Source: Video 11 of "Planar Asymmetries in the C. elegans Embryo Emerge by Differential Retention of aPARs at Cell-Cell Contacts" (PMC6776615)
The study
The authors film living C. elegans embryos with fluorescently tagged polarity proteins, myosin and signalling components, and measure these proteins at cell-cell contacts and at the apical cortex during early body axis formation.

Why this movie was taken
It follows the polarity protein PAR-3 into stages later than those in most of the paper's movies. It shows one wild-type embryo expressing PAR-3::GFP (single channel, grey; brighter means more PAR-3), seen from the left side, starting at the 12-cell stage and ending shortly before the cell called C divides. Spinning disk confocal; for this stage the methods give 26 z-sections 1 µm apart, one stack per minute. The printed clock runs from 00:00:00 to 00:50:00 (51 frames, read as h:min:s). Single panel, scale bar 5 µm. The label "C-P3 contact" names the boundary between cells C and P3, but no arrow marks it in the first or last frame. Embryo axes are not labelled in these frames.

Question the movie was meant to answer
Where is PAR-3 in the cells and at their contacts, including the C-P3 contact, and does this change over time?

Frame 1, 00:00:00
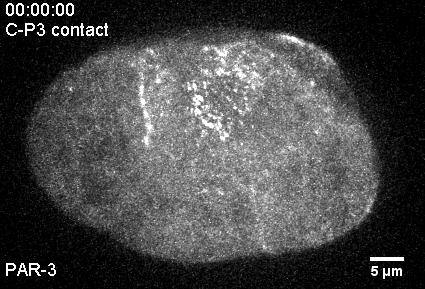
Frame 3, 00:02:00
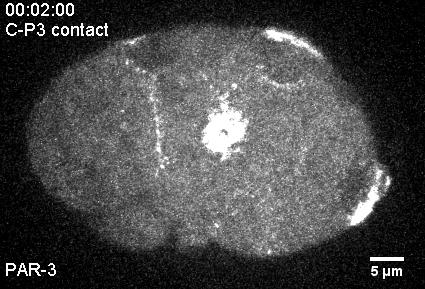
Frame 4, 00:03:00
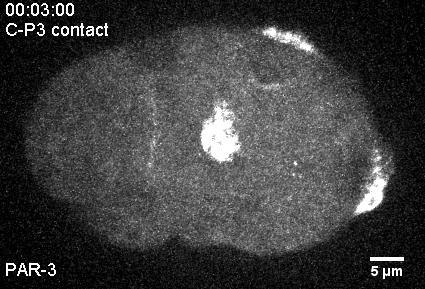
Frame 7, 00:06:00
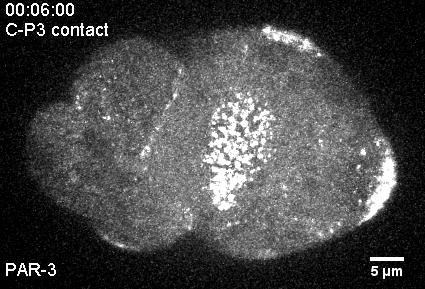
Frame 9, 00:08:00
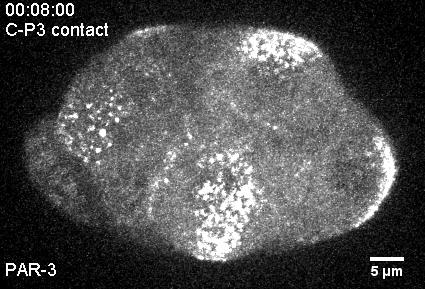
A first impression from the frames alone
The AB-side contact line seems to follow the cell cycle of P2 or C, not of the AB cell. Seen: the ABpl-P2 line is strong at frames 2-3 and faint at frames 4-5, just before and during P2 cleavage, although ABpl's own apical pool is then compact and bright. The line returns at frames 7-8, once C is born. At frames 12-13 it persists as short clusters while ABpl's apical pool dissolves. At frames 25-29 the central border fades as C loses its clusters, while the adjacent AB domain stays bright. A few puncta remain at this border at frames 36-38, when the AB cells are diffuse. Inference: much of this contact PAR-3 may belong to the P2/C side, so each border would report the cycle of one owner cell. The notes raised ownership for single moments but did not draw out the repeated pattern. Caveat: the whole embryo dims at frames 4-5, and borders can tilt out of view.

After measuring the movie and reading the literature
Some PAR-3 borders fade when one neighbour divides
In the few early worm embryos examined, the polarity protein PAR-3 faded from four shared cell borders around the division of one neighbour while the other neighbour still had its own PAR-3 patch, but two other events went against this, so the movies cannot say which cell the border PAR-3 belongs to.

Ownership of the border PAR-3 could not be tested: there is no one-sided label, no nuclear marker and no z-stack. What can be tested is timing, and it gives a mixed answer.

PAR-3 marks a few borders in the early embryo, above all those of P2 and its daughter C with AB cells. The first reader proposed that these lines follow P2 or C, not the AB cell. I measured each line against its flanks and against displaced control traces.

The first episode is weaker than it looks. The whole embryo dims at frames 4-5. After normalisation the ABpl-P2 line drops from 0.63 to 0.38, but the recovery at frames 7-8 is within error. The decline appears in 3 of 3 embryos, clearly in Videos 8 and 9, with ABpl's pool flat in two. The paper plots it (Fig. 3B), ties it to ABpl's movement and assigns the protein to ABpl. Contact shrinkage coincides, so this episode cannot decide.

Later episodes tell more. When ABpl's pool vanishes in mitosis, part of the border line survives (one event). When C's clusters vanish, both its AB borders sink to control level while the ABpla pool is at its brightest (one embryo); the ABarp pool weakens somewhat. In Video 10 the MS-E line disappears with the MS pool while E's is steady (one embryo). Jittered fixed corridors give the same losses. I did not find the C and MS cases stated in the paper. A full apical pool in one neighbour is therefore not enough to keep these lines.

Strict single ownership nevertheless does not fit. C's daughters regain clusters by frames 34-38, but their AB lines stay weak until the AB cells leave mitosis at about frames 40-42. That agrees with the paper's statement that this PAR-3 is lost in AB divisions and then re-established, although slow re-formation after C's division is possible. The C-P3 line outlasts C's clusters and dips later. At MS-E the governing cell is the anterior one. The reader also joined two borders at frames 15-19.

The best account is ordinary mitotic release of PAR-3, with both neighbours mattering and one dominating at some borders. PAR cycling in P-lineage cells is known. Rounding and tilt remain possible. Puncta behind the line in Video 9 could be P2's or ABpr's. What is left as new is small: three borders, in two embryos, fading with C or MS. Degrading PAR-3 in one neighbour would settle ownership.

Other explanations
A. Geometry: rounding, shrinkage or tilt of the border out of the section. For: ABpl's posterior contact shrinks over 240-360 s (Fig. 7E), ventral movement and P2 rounding coincide; cannot be excluded for ABpl-P2, and z-stacks are not available. Against: two C borders of different orientation fade with C's clusters while C-P3 stays sharp. About 25%.
B. All contact PAR-3 on the ABpl side (the authors' view), cleared by flow. For: fastest flow comes from posterior and ventral contacts. Against: line survives loss of ABpl's pool; C borders lost beside a full ABpla pool. About 10% as a full account.
C. Strict one-owner rule on the P2/C side, as first proposed. Against: late C-AB recovery follows AB exit; C-P3 outlasts C's clusters unless P3 owns it; MS-E follows MS. The late weak lines may instead be slow re-formation after C's division, which would rescue it. About 10%.
D. Dimming or display scaling: explains much of frames 4-5 only, not C or MS-E loss beside bright pools.

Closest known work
Nearest: PMC6776615 (opened, source). Same ABpl-P2 line and decline, and AB-division loss of ABpl-C; differs in assigning the protein to ABpl. Left as new: loss at C borders and MS-E with the C or MS cycle, and line survival in one ABpl division.
PMC13170641 (opened in part): in P-lineage cells PAR-1 and CHIN-1 membrane binding follows CDK-1; early P2 loads aPARs all round its membrane, later sorted from PAR-2. It notes that PAR-3 varies with the cell cycle. No PAR-3 at ABpl-P2 or C borders in the passages read.
PMC5563072, PMC7211019 (search openings only): zygote PAR assemblies; cell-cycle-dependent Par condensation in fly neuroblasts. Same general idea, other cells. PMC12632793: preprint of PMC13170641, not opened.

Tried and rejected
Frames 4-5 as a clean line loss: mostly whole-embryo dimming. Recovery at 7-8: within error. Lower segment at frames 15-19 as C-AB: likely AB sister border. Ventral C border as C-E: corrected to C-ABplp from Fig. 7D. Video 9 puncta as proof of P2 PAR-3: ABpr not excluded. Video 7 as an independent embryo: rejected. Correlation as proof: ABarp pool also correlates (0.81), 12 monotonic points. Endpoints were hand-placed; re-run with jittered fixed corridors: C and MS-E losses hold. In that run some displaced nulls were high (up to 0.76) because they cross pools or other borders. P3's own cycle was not measured.

